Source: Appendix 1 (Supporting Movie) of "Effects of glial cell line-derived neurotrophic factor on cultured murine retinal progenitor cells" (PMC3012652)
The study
The authors grow retinal progenitor cells, isolated from the neural retina of newborn (postnatal day 1) GFP transgenic C57BL/6 mice, in serum-free medium with or without EGF (20 ng/ml) and/or GDNF (10 ng/ml). They test what GDNF does to the cells' morphology, growth, survival and gene expression.

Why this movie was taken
It is the live monitoring of dissociated progenitor cells after seeding, in uncoated culture vessels where cells may float or adhere. Green is GFP carried by the cells themselves; it marks cells and does not report a particular state. It is a single fluorescence field from an IncuCyte imager inside the incubator, with images about every 45 min according to the methods. A day and hour clock is printed at lower left, from day 0, 0:00 to day 5, 6:33. The monitoring compared EGF with EGF+GDNF; which medium this field had is not stated. No scale bar is given.

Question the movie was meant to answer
How do dissociated retinal progenitor cells behave over several days in culture, and how do their movement, number, size and arrangement change, if at all?

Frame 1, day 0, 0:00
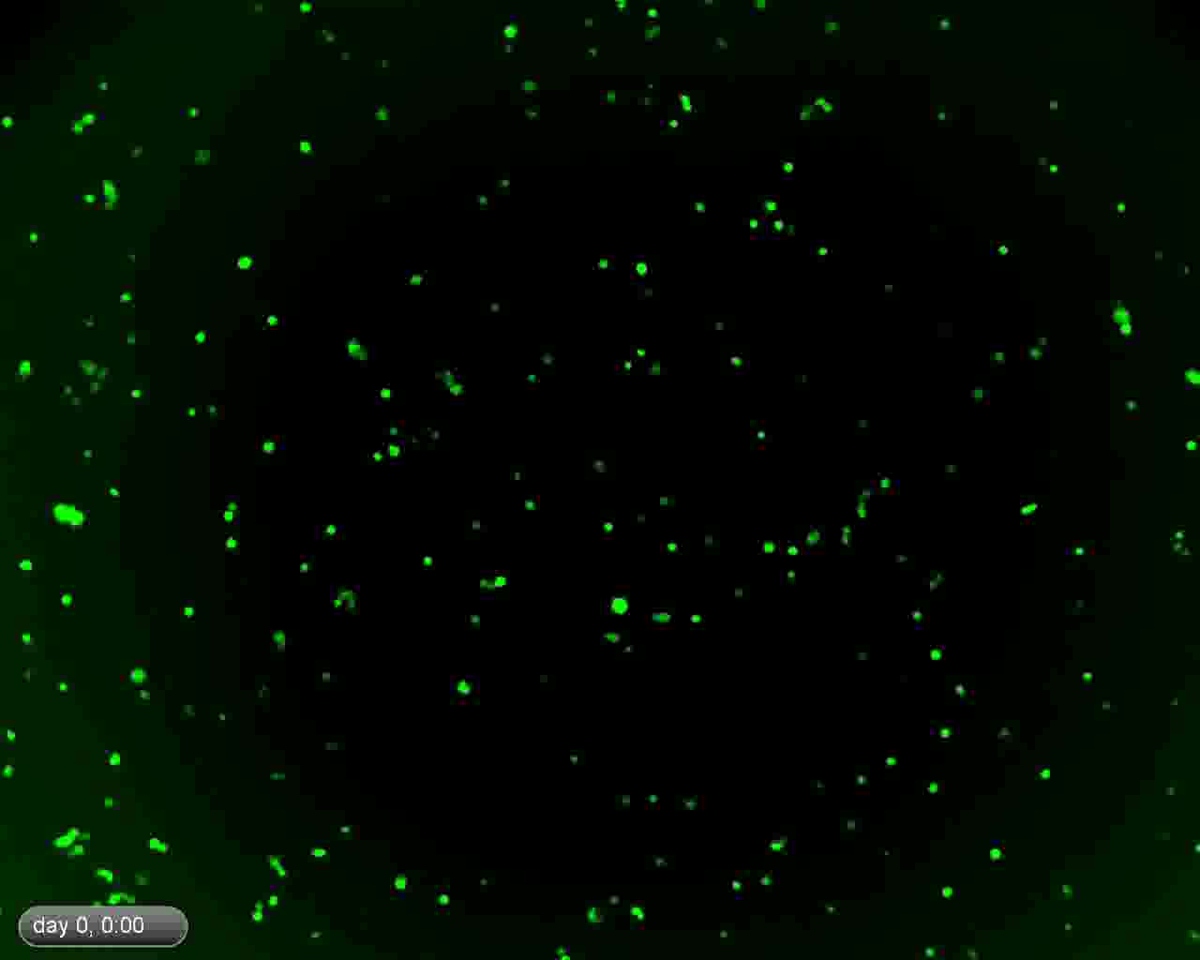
Retinal progenitors from newborn mouse are the late dividing cells of the neural retina; in the intact tissue they sit in a neuroepithelium, held by junctions to their neighbours, and still produce late cell types such as rods, bipolar cells and Müller glia. Dissociation strips away those contacts. In serum-free medium, EGF acting through its receptor is known to keep such cells dividing, while GDNF, which signals through RET and GFRα co-receptors, may add support for survival or growth. On uncoated plastic each cell can float, attach, divide, die or join others into spheres, and the movie asks which of these happens over five days.

At the start the population is mostly dispersed: the GFP-carrying cells lie as small, rounded, separate bodies without visible processes, as expected of cells that have just lost their attachments. A minority are already in pairs or small clumps, which are probably incompletely dissociated tissue or early re-adhesion; one frame cannot separate these from recent division. GFP brightness varies widely between cells, which could reflect expression, health or depth in the medium, so dim cells cannot be called dying. Whether any cell is attached or moving is also still unknown.

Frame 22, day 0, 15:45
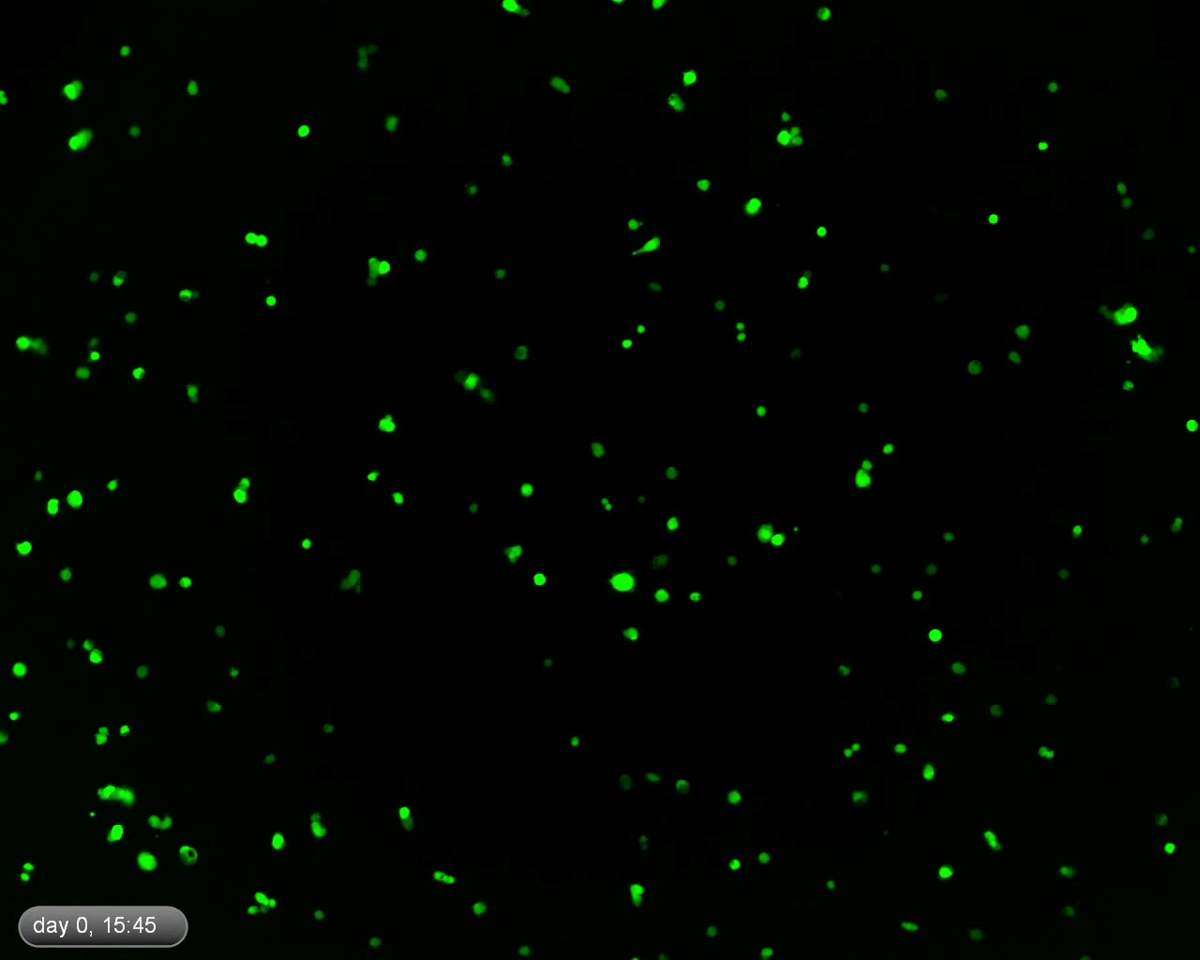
The progenitors are settling and starting to move individually, but the culture has not yet expanded or assembled into spheres. Many cells keep the same neighbours for hours, which suggests they rest on or weakly adhere to the plastic. Movement is rising: a typical single cell shifts about 0.14 of its diameter between images in the first hours and about a quarter by now. Near the centre, one cell has become elongated with a tapering tail, the polarised shape of a crawling cell, probably driven by actin protrusion and some substrate grip.

Contacts go both ways. Several separate cells now sit in pairs or small groups, while a compact clump in the lower left persisted for about eleven hours and then loosened, so some early clumps are not committed spheres. One cell near it has a dark, GFP-free centre, possibly a large vacuole.

Cells are also being gained and lost. At lower right an isolated round cell became a two-lobed pair at 7:30 and stayed two-celled, a probable division. Near the centre a dim cell broke into two unequal bodies at 12:00 and was gone by 15:00, as in apoptotic fragmentation, and a few other still, isolated cells vanished in place. Separate bodies fell from about 200 to 170 through pairing and loss.

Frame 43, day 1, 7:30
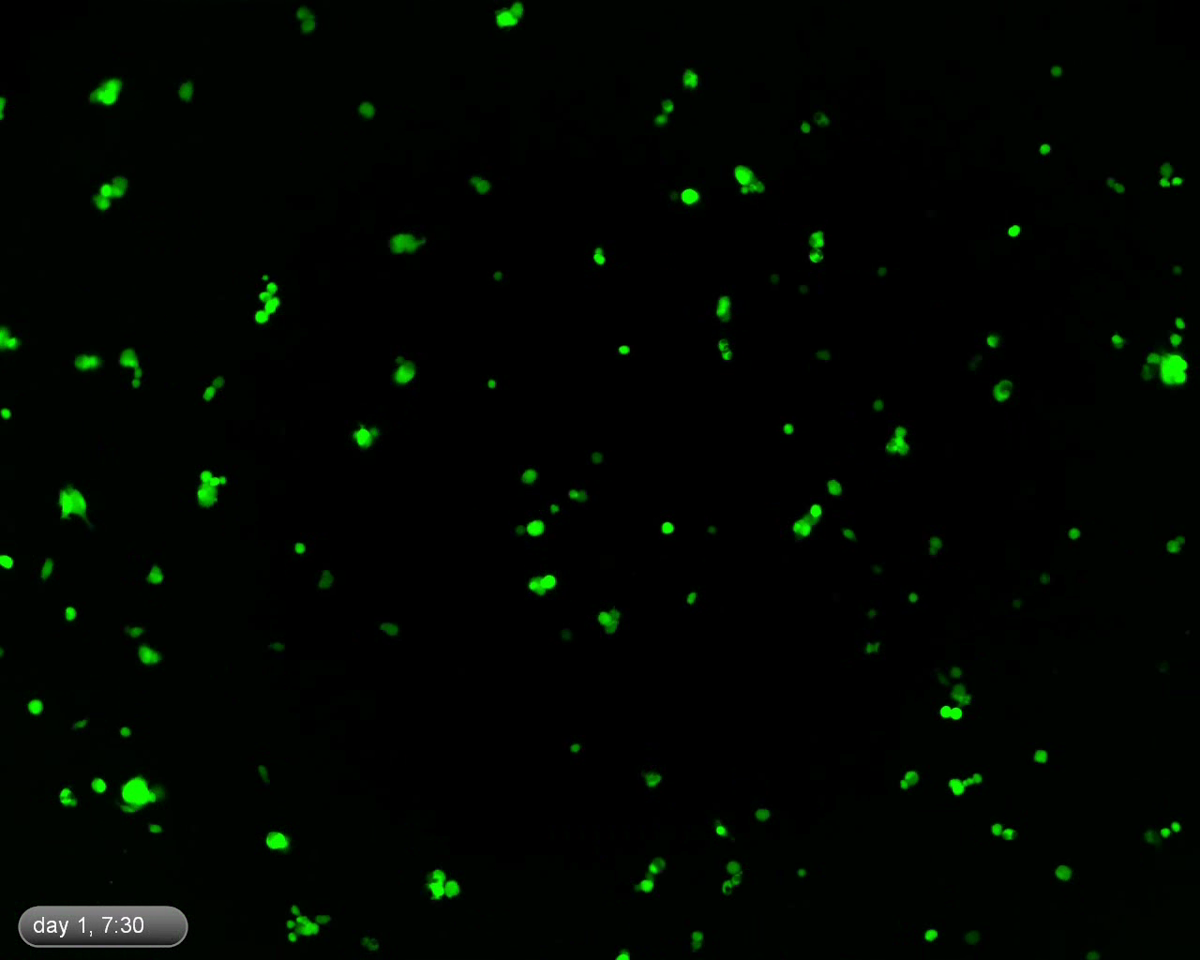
The progenitors have shifted from mostly solitary to small groups: separate bodies have dropped from about 170 to 115, and many are now clusters of a few cells. Much of this is aggregation. Beside the right edge, two neighbouring clumps met within about two hours, rounded into one compact mass by 21:00, and stayed together while the mass moved and briefly stretched out a tail. Cadherin adhesion with actomyosin tension would probably pull cells together this way, restoring contacts lost at dissociation.

Crawling probably brings cells into reach; single cells now shift nearly half a diameter between images. On the left, two adjacent cells joined early, and the group now extends a thin process, suggesting it grips the plastic. The lower-left cells that had loosened have gathered again into a bright mass. Small groups remain labile: a trio right of centre separated by day 1, 2:15, then regrouped.

Division adds a few cells. Toward the lower right, an isolated cell that had been round for hours became two equal round cells at day 1, 3:00, with its total GFP kept, and they stayed together for hours. The crawling cell near the centre drew into a smooth ball at 17:15 and was lobed by 18:00, a possible mitosis, though its lobes merged again. Some still, isolated cells also vanished, so loss continues.

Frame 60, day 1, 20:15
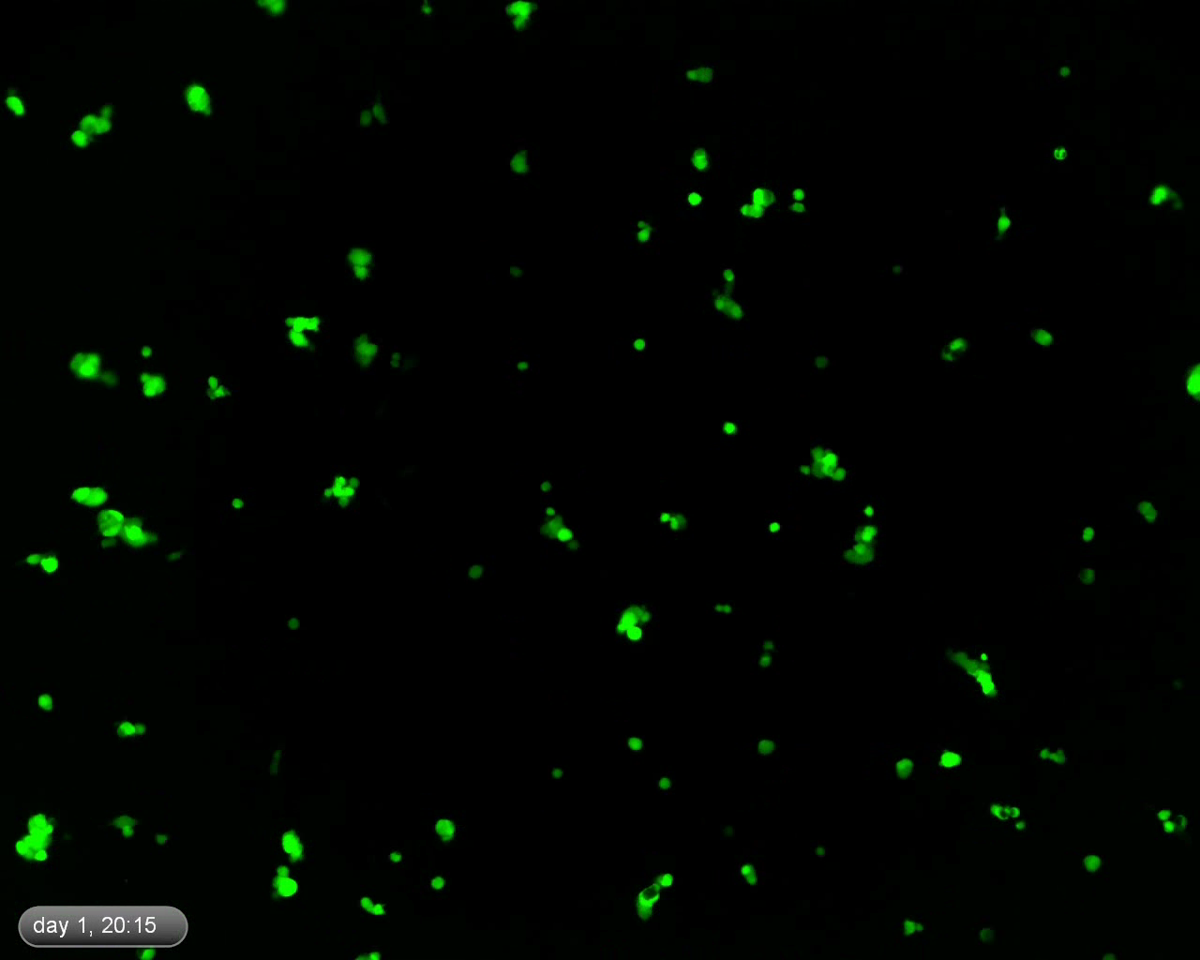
Aggregation now works at a second level: small groups of progenitors are merging with one another, not just single cells pairing. Near the centre, two groups of two or three cells drew together by about 12:00, compacted by 13:30 and stayed joined, even when drawn out into a row at 19:30. On the left, a few dim cells formed a loose chain, gathered into a clump, then moved toward a neighbouring group and fused with it by 15:45; the product still has two lobes and now lies against the formerly tailed group. That group kept putting out and withdrawing short processes until about 15:45 and then rounded, so its grip was probably repeated but brief.

Mergers within a few hours are too quick to need division, and probably reflect crawling followed by cadherin adhesion and cortical tension. Compaction is incomplete: the lower-left mass is again lumpy, and one group at lower right has stretched out. Separate bodies are down to about 90, largely through merging, though the big right-edge mass is also leaving view. Right of centre, one still, isolated cell vanished in place between 11:15 and 12:00, so some loss is likely. Several cells have GFP-free centres, possibly vacuoles; no division is clearly resolved.

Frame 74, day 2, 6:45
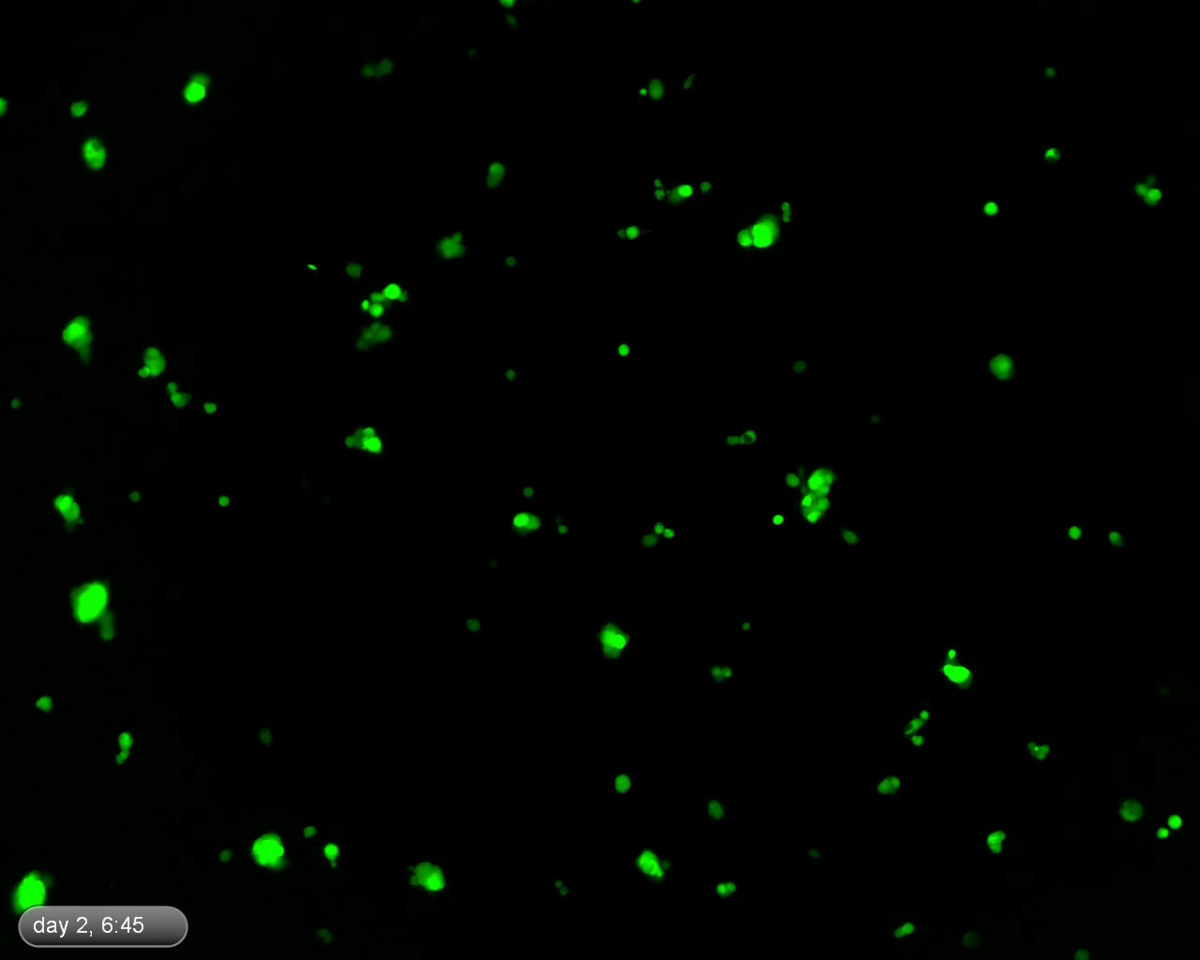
The culture is now consolidating: progenitor groups fuse, then tighten into rounder masses, an early form of sphere assembly. On the left, the two-lobed product compacted by 21:45 and met a neighbouring small group by day 2, 0:00; after stretching and trailing cells, it is now one dense mass with a dim tail. Two groups near the bottom joined by 0:00 but stayed lumpy for hours before rounding. At upper right, two small bodies joined by 1:30 and rounded by 3:00. Two further mergers, in the upper centre and right of centre, took longer; the latter is still lumpy.

Cadherin adhesion probably holds the groups while cortical tension minimises their surface, with residual grip on the plastic opposing rounding. Consistent with this, the stretched lower-right group drew in by 0:00. An upper-right cell kept thin processes for hours, longest at 3:45, then withdrew them and rounded by 5:15, perhaps detaching or entering mitosis, but no split follows. Some single cells barely move, so recruitment is uneven. Near the bottom, a small dim single cell became a pair at 21:00 without gaining in area or GFP, and the pair vanished after 3:45. Fragmentation of a dying cell fits this better than division, so proliferation gains no support here.

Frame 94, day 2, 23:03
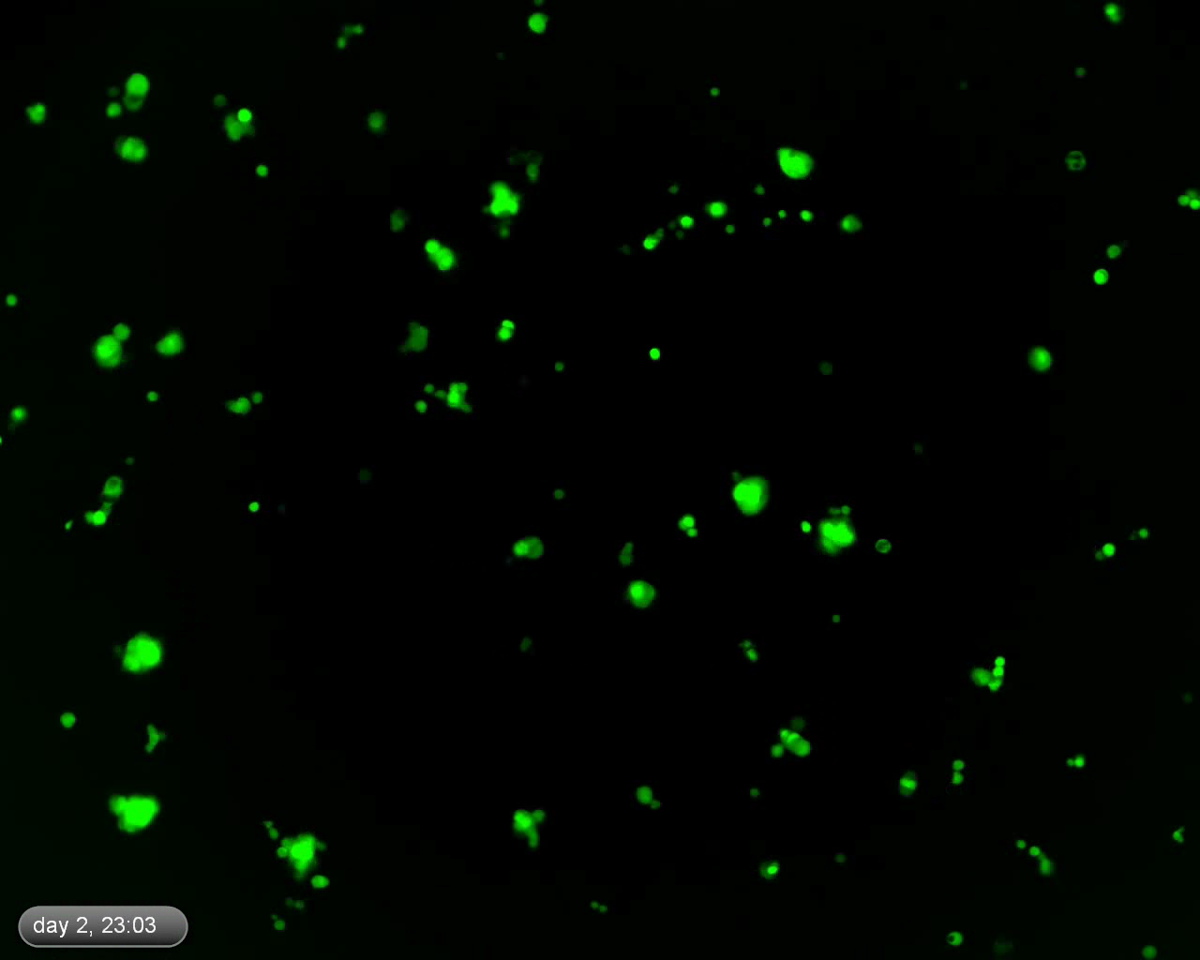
The progenitor groups keep assembling, but compaction proves reversible, so the earlier "early sphere assembly" was not a one-way step. The dense left mass drew in its dim tail by 12:00, and two groups left of the upper centre fused over the same few hours. The lumpy mass right of centre went through more than one cycle: it rounded by 12:00, loosened at 16:30, was smooth again at 18:45 and loosened once more by 20:15. Farther left, one compact group opened into a short chain. Probably cortical tension and cadherin adhesion tighten groups while crawling, substrate grip or weak contacts pull them apart.

Between 21:00 and 23:03 no image was taken, and the field itself shifted. After this pause a smooth, round mass lies beside the right-of-centre one with no local precursor, so it probably drifted in, unattached. In the upper centre the large mass has moved and many small bodies lie strung out below it; they could be shed cells, drifted cells or fragments of dying ones, since nobody saw them arrive.

One dim cell right of centre became a GFP-poor ring by 17:15, suggesting vacuolation and possibly degeneration. No division is resolved.

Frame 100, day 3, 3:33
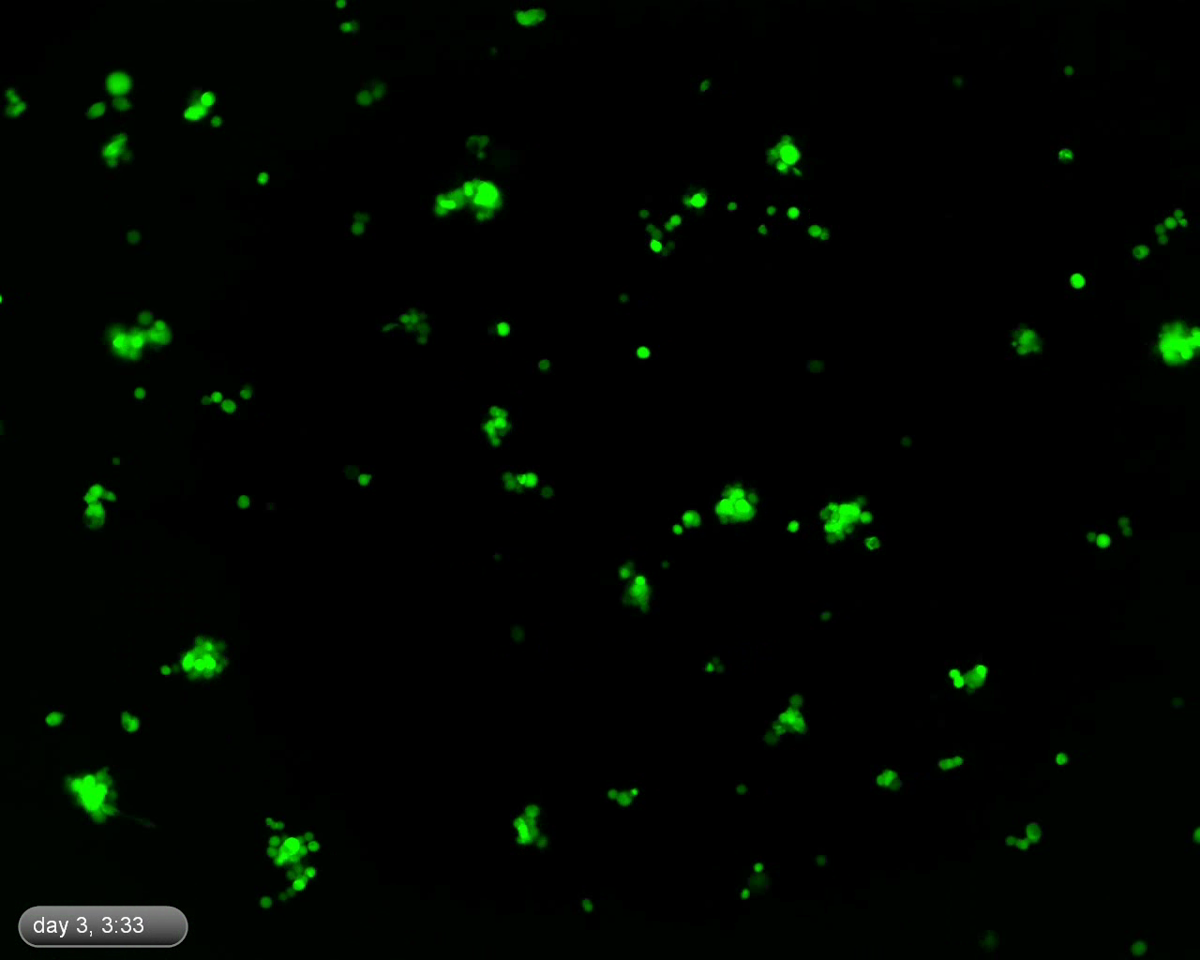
The progenitor groups now loosen and fuse at the same time. The left mass and the smooth right-of-centre mass, both compact at 23:03, opened by about 1:18 to 2:03 into grape-like clusters of rounded cells, as did the rounded group near the right edge. Probably weaker adhesion, lower cortical tension or settling onto the plastic lets cells bulge outward; division could contribute, but no split is resolved. A focus change may exaggerate the effect by making individual cells easier to see.

Meanwhile, two groups left of the upper centre met by about 0:33 and stayed joined, and two groups at the far left joined by 2:48. Both products remain lobed, so joining precedes rounding. The lower-left mass has put out a long, thin process, visible from about 2:03, probably a neurite-like or glial-like extension or a retraction fibre.

A large cluster entered at the right edge, so it is not local growth. The right-of-centre ring cell persists. A hollow cell near the bottom edge did not: it became speckled, then larger and pale by 0:33, and was gone by 1:18, which fits vacuolation followed by swelling and lysis.

